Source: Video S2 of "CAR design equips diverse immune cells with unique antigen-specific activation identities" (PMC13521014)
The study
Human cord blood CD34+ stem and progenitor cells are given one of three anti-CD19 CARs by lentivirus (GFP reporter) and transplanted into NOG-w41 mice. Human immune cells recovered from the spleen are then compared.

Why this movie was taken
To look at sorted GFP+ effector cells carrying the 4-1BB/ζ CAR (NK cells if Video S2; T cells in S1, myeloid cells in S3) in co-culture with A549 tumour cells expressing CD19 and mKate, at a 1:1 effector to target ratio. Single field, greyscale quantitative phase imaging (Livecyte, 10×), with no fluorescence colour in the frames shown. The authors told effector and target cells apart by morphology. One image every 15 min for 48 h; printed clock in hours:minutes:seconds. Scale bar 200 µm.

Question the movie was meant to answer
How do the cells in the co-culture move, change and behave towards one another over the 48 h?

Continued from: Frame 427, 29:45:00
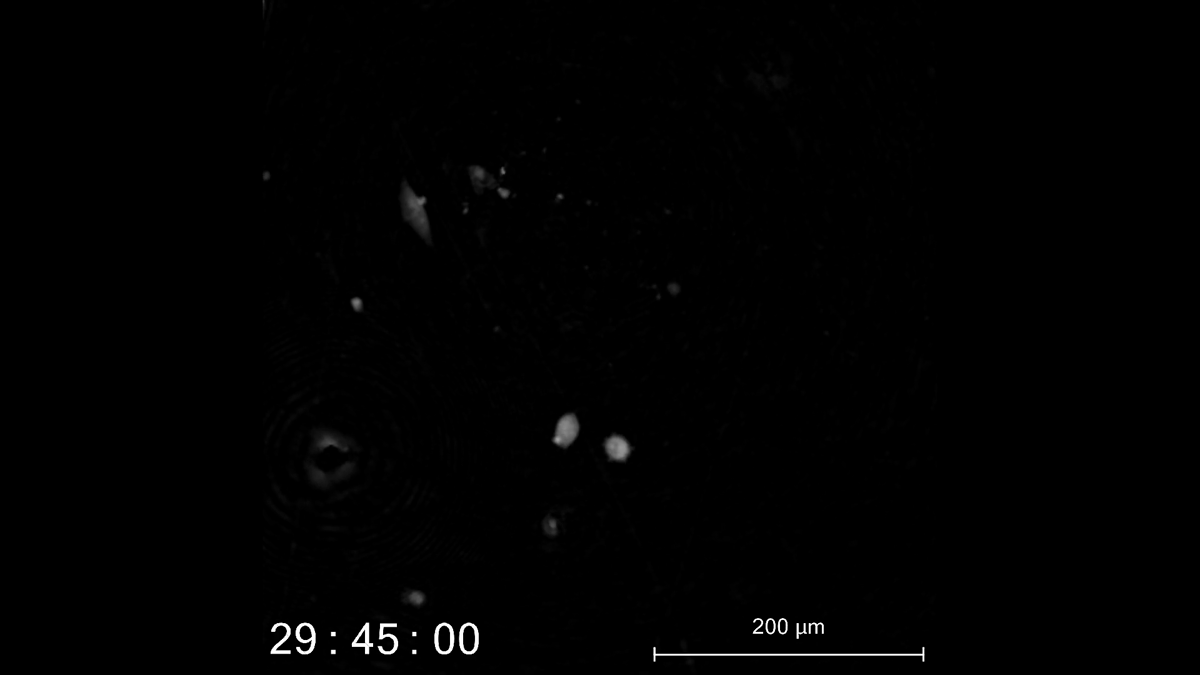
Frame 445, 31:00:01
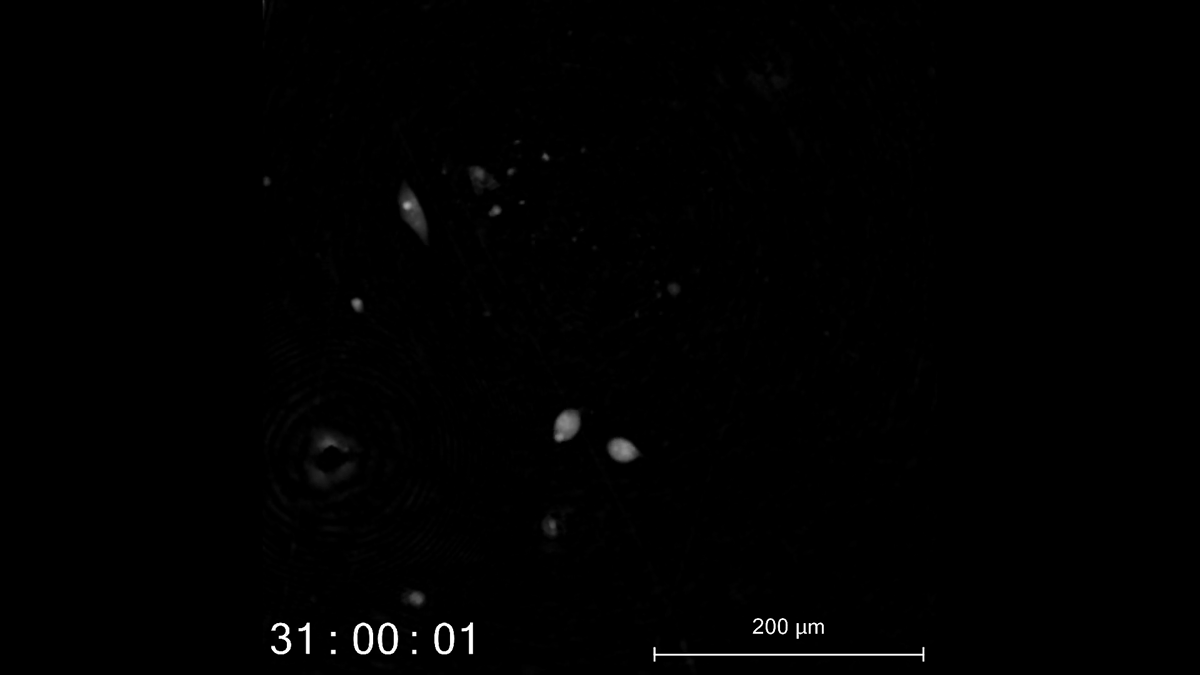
The right-hand A549 cell of the lower pair has again pulled back from full rounding, so its cortical contraction was reversible. The knobs faded through 30:30, the edge roughened again at 30:45 with a point on the side away from its partner, and by 31:00 it is a smooth oval with a short tail there, about 25 µm in all. Regaining polarity without fragmenting makes the knobs poor evidence of apoptosis, and it did not divide, which weakens the mitotic reading. Repeated unstable adhesion, perhaps from sublethal stress, fits better.

Its partner stays a dense oval. The small body stuck out from its lower end around 30:00–30:30, then lay back against it, so they are probably tethered.

The upper effector moved from the flank to overlap its target's body by 30:00 and has stayed there, compact again. It could lie above, beneath or even inside the tumour cell. The target remains spread and unblebbed, and is still thickening. The irregular effector has crawled about 15 µm, leaving the granular cell's edge.

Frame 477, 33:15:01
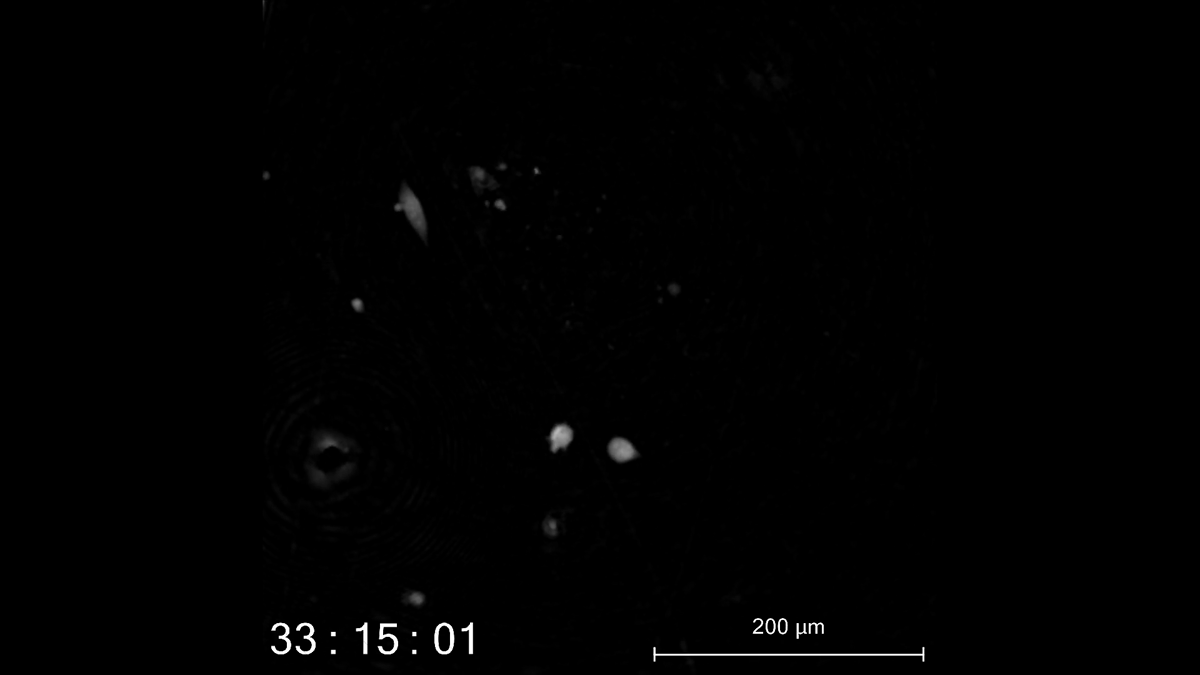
The left-hand A549 cell of the lower pair has suddenly contracted, now the strongest candidate for a damaging hit, since the small body had stayed at its lower end. It shortened with a rough edge at 31:45, recovered a smooth oval by 32:00, and held that until 33:00. Within the next 15 min it shrank to a dense, knobby body about 20 µm long, and the attached body can no longer be told from the knobs. Actomyosin-driven blebbing early in apoptosis is plausible, perhaps after CAR-directed granule release, but its partner reversed a similar state. That partner remains a smooth oval with a short tail.

The upper effector has crossed its target: it entered from the flank facing the granular cell and by 33:00 bulges from the opposite flank, so it probably passed above or beneath the tumour cell rather than being taken inside. Activated NK cells scan target surfaces in this way in other work (PMC3945532). The target stays spread and unblebbed. The irregular effector shuttles near the granular cell, briefly meeting a smaller body, so it remains motile.

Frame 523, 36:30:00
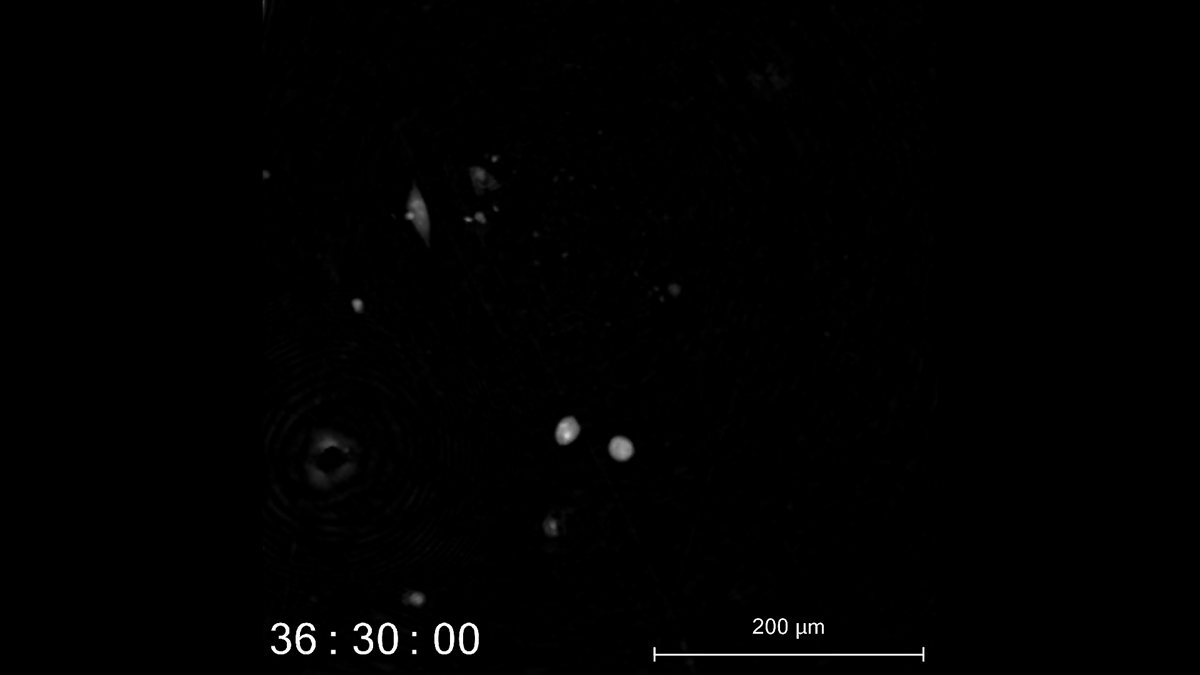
The left-hand A549 cell of the lower pair has survived its sudden contraction, so the knobby state at 33:15 was reversible and no longer counts as good evidence of a lethal hit. Its outline was smooth by 33:30, turned ragged again at 34:00 and recovered within 15 min. The cell then stayed a dense oval, apart from a brief compaction with a rough lower edge at 36:00. Other tumour cells can repair sublethal T-cell hits, with a median near 50 min for nuclear-envelope leaks (PMC8410835), but nothing here reports such damage. A dense spot has lain inside its lower half in most frames since 34:15, probably the attached body overlapping the cell, though condensed internal material is possible.

Its partner lost its short tail between 35:30 and 36:00 and is again a smooth sphere of about 18–20 µm. Both cells stay compact and neither has divided; weakened adhesion from sublethal stress fits, while mitotic rounding remains possible for the partner.

The upper effector bulged from its target's flank, barely touching at 34:15, then overlapped the margin again by 36:30. The target remains spread and unblebbed. The irregular effector circled from beside the granular cell to below it, with a small bright body close by, so it is still motile but forms no lasting attachment.

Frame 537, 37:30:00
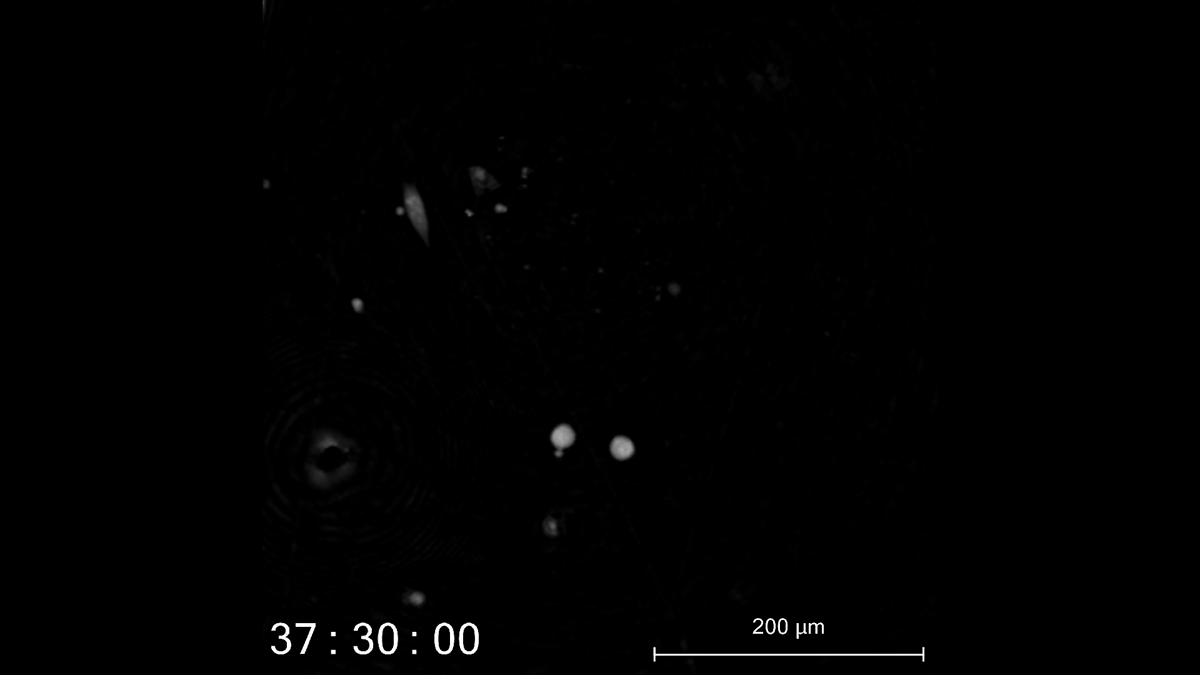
The left-hand A549 cell of the lower pair has now rounded fully, as its partner did earlier, probably because cortical tension has overcome its last adhesions. It went from a slightly elongated oval at 36:45 to a smooth sphere about 18 µm across by 37:15. Over the same half hour its dense spot moved from the lower edge to the outside, where a small knob of about 6 µm now hangs from the cell. The spot was therefore most likely the attached body lying over or under the cell, though a single bleb could look similar. Neither sphere has fragmented or divided, so mitotic rounding and sublethal stress both remain possible, and death is not shown.

The upper effector has again slid outward, and by 37:15 it only touches its target's flank. The target's upper tip is blunter, but the cell remains spread and unblebbed, fitting loose, repeatedly renewed contact. The irregular effector moved about 15–20 µm past the granular cell, parting from its small companion.

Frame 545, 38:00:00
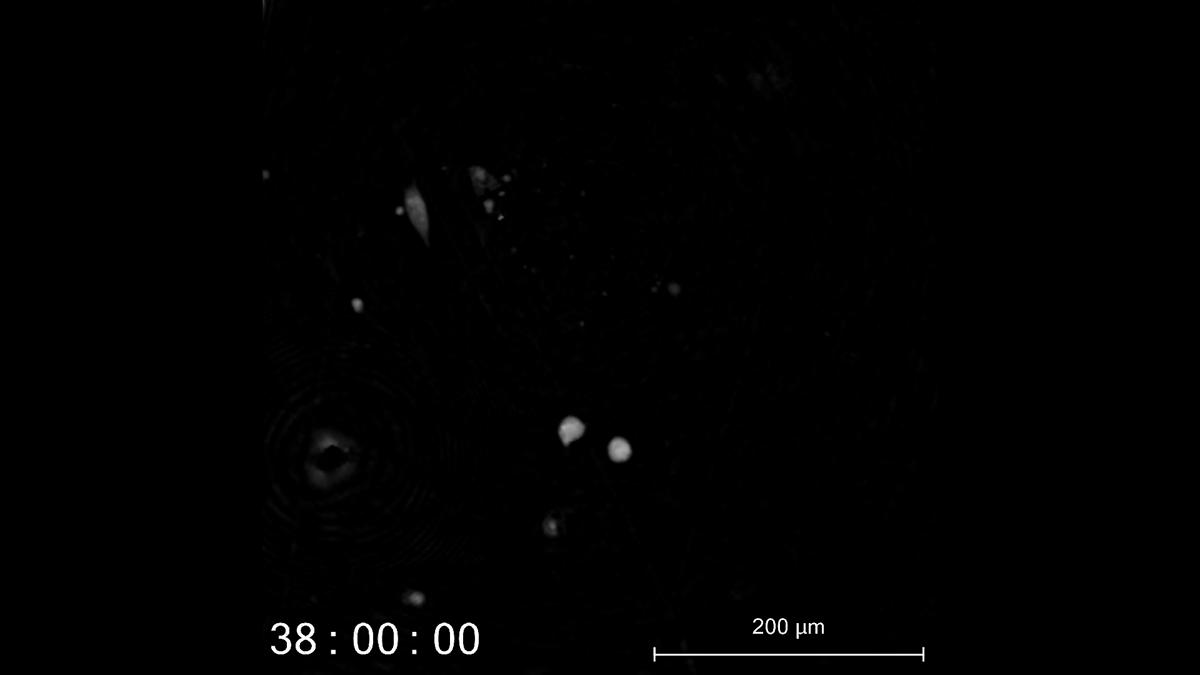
The left-hand A549 cell of the lower pair is breaking symmetry again after its brief full rounding, so its cortex and membrane still work. By 37:45 it had a small point on the side facing its partner, and by 38:00 its body had shifted about 8 µm, up and toward that partner. A blunt, tapered lobe now trails where the small knob hung. The attached body has probably been pulled against or over the cell as it moved, although a resorbed bleb would look similar. This regained polarity, without division or fragmentation, makes mitotic rounding less likely for this cell and favours reversible loss of adhesion. The partner remains a near-sphere, so mitosis or stress is still open there.

The upper effector stays at its target's flank, touching or nearly so, while the target stays spread and its upper tip has sharpened again, so it is still remodelling without visible injury. The irregular effector elongated and reached the granular cell's edge by 37:45, then backed off about 5 µm, another brief encounter rather than a stable attachment.

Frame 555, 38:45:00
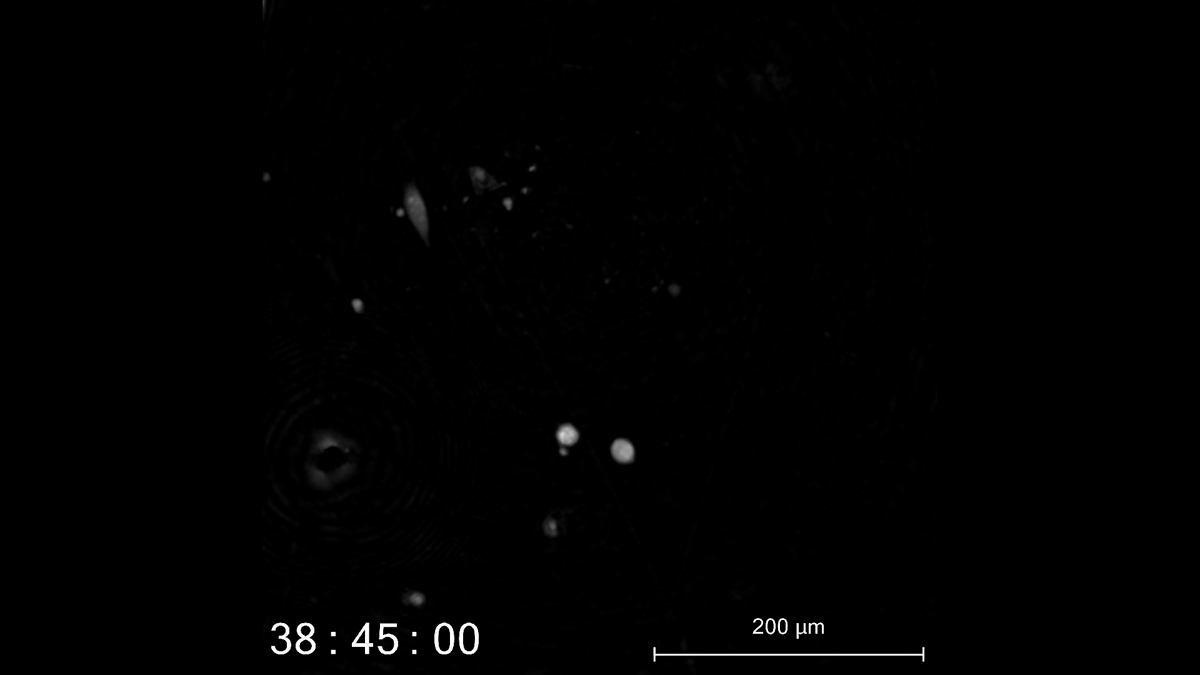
The left-hand A549 cell of the lower pair has lost the polarity it seemed to regain and rounded up again. Its tapered lobe was gone by 38:15, when a body about 6 µm across lay just below it. The lobe at 38:00 was therefore probably this body overlapping the edge, so my argument against mitotic rounding is weaker. The body stays within a few micrometres and seems to touch again by 38:45, which fits an adhesive or membrane tether. The tumour cell went from a short oval to a sphere of about 18 µm by 38:30, then to a denser, mottled one of about 16–17 µm. Cell shrinkage early in apoptosis is plausible, but so are mitotic rounding and tighter contraction. Its partner, still compact, shows a slight corner by 38:45.

The upper target and its flank effector barely changed, so loose contact remains without visible injury. The irregular effector stayed near the granular cell until 38:30, then crawled about 15 µm away, another brief encounter.

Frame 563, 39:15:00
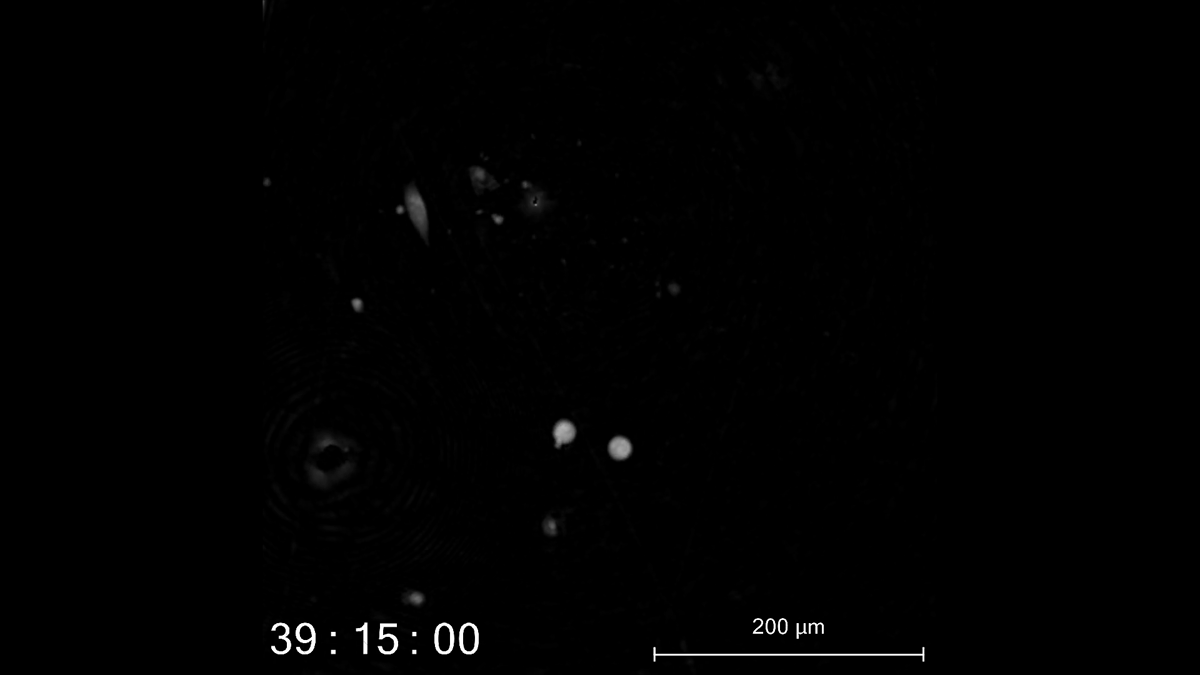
The left-hand A549 cell of the lower pair has not carried its shrinkage forward, so the early apoptotic reading at 38:45 is weaker. By 39:00 it was a slightly elongated, smoother body, and by 39:15 it is again a sphere of about 18 µm with its mottling gone. The small body stays at its lower edge, now broadly joined to it, which supports a lasting adhesive or membrane tether. Its partner lost its slight corner and is a smooth sphere too. Both cells shifted about 3 µm in the same direction while other cells barely moved, so they are probably weakly anchored and drifting together. Mitotic rounding and sublethal stress remain open, since neither has divided or fragmented.

The upper flank effector still touches or nearly touches its spread, unblebbed target. The irregular effector crawled about 12 µm away from the granular cell, mostly after 39:00. The new dark spot with a halo nearby is probably a phase artefact around floating material, not a lysed cell.

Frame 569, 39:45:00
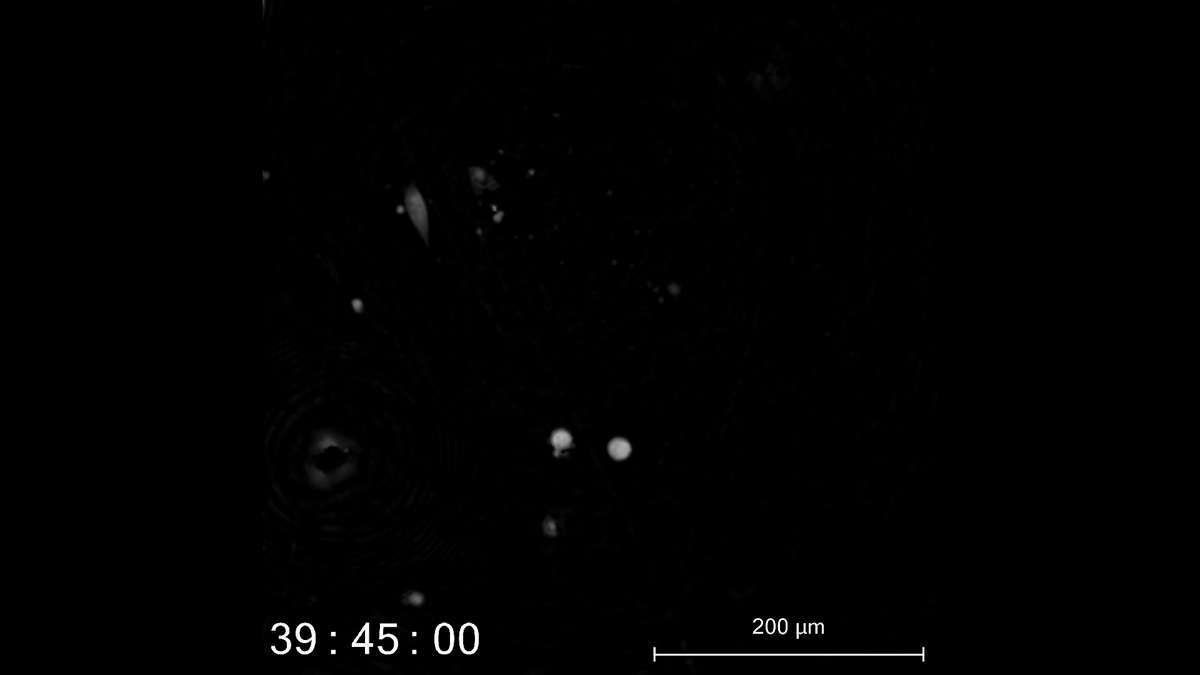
The left-hand A549 cell of the lower pair is contracting again and now has a ragged cluster at the end where the small body was attached, so a damaging process has become more plausible. It was a slightly narrower oval by 39:30, with the attached body directly below and beginning to look irregular. By 39:45 the main cell is a mottled sphere of about 16 µm, with a broken cluster beneath it. Apoptotic blebbing or shedding of fragments could produce this, but the attached body may itself be breaking up, and sharp phase edges can exaggerate the raggedness. Similar shrinkage at 38:45 reversed, so death is not yet established. The cell moved about 6 µm toward the attached side while its smooth, spherical partner moved only about 1 µm, which weakens my idea that they drift together.

The upper effector still touches or nearly touches its spread, unblebbed target. The irregular effector shifted only a few micrometres and returned, so its crawl has paused.

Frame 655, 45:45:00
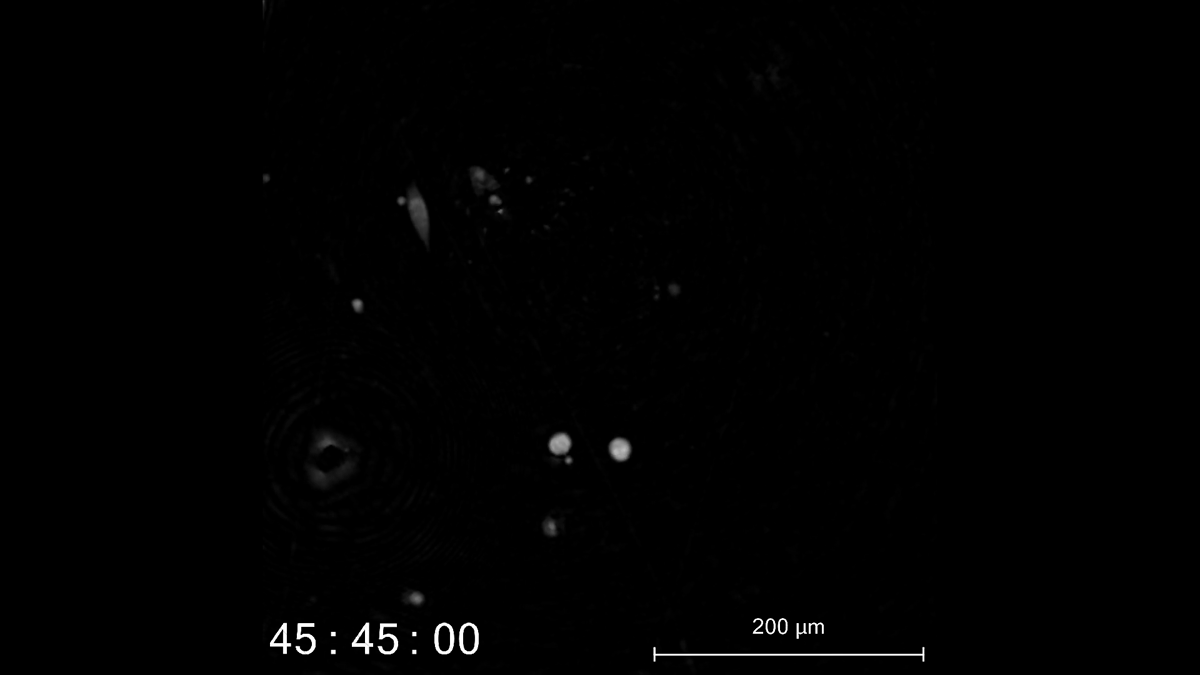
The lower pair of A549 cells has settled into prolonged rounding broken by brief blebbing bouts, rather than division or overt death. The left cell's ragged cluster had resolved into one compact body by 40:00, so my suggestion at 39:45 of shedding or break-up is not supported. Short knobs then came and went, on the left cell at 40:00, 40:45, 43:15 and 44:15, and on the partner at 40:00, 44:30 and 45:15, each bout fading within about 15–30 min. The partner has no attached body, so these bouts do not require an effector in contact. The small body stayed tethered to the left cell and swung from below it to its lower side facing the partner. The partner has been near-spherical since 36:00. Mitosis takes about an hour in HeLa cells and less in A549 cells (PMC3180452), so ordinary mitosis is now unlikely; lost adhesion from sublethal stress, mitotic arrest or slow death remain possible. Their retained optical density argues against lysis.

The upper effector slid about 6 µm along the flank by 41:45 and then stayed, while its target remains spread and unblebbed. The irregular effector keeps shuttling 5–10 µm at a time but has stayed within about 30 µm of one spot beside the granular cell since 22:45, so it is probably tethered or held there rather than roaming. The parked effector never moved.

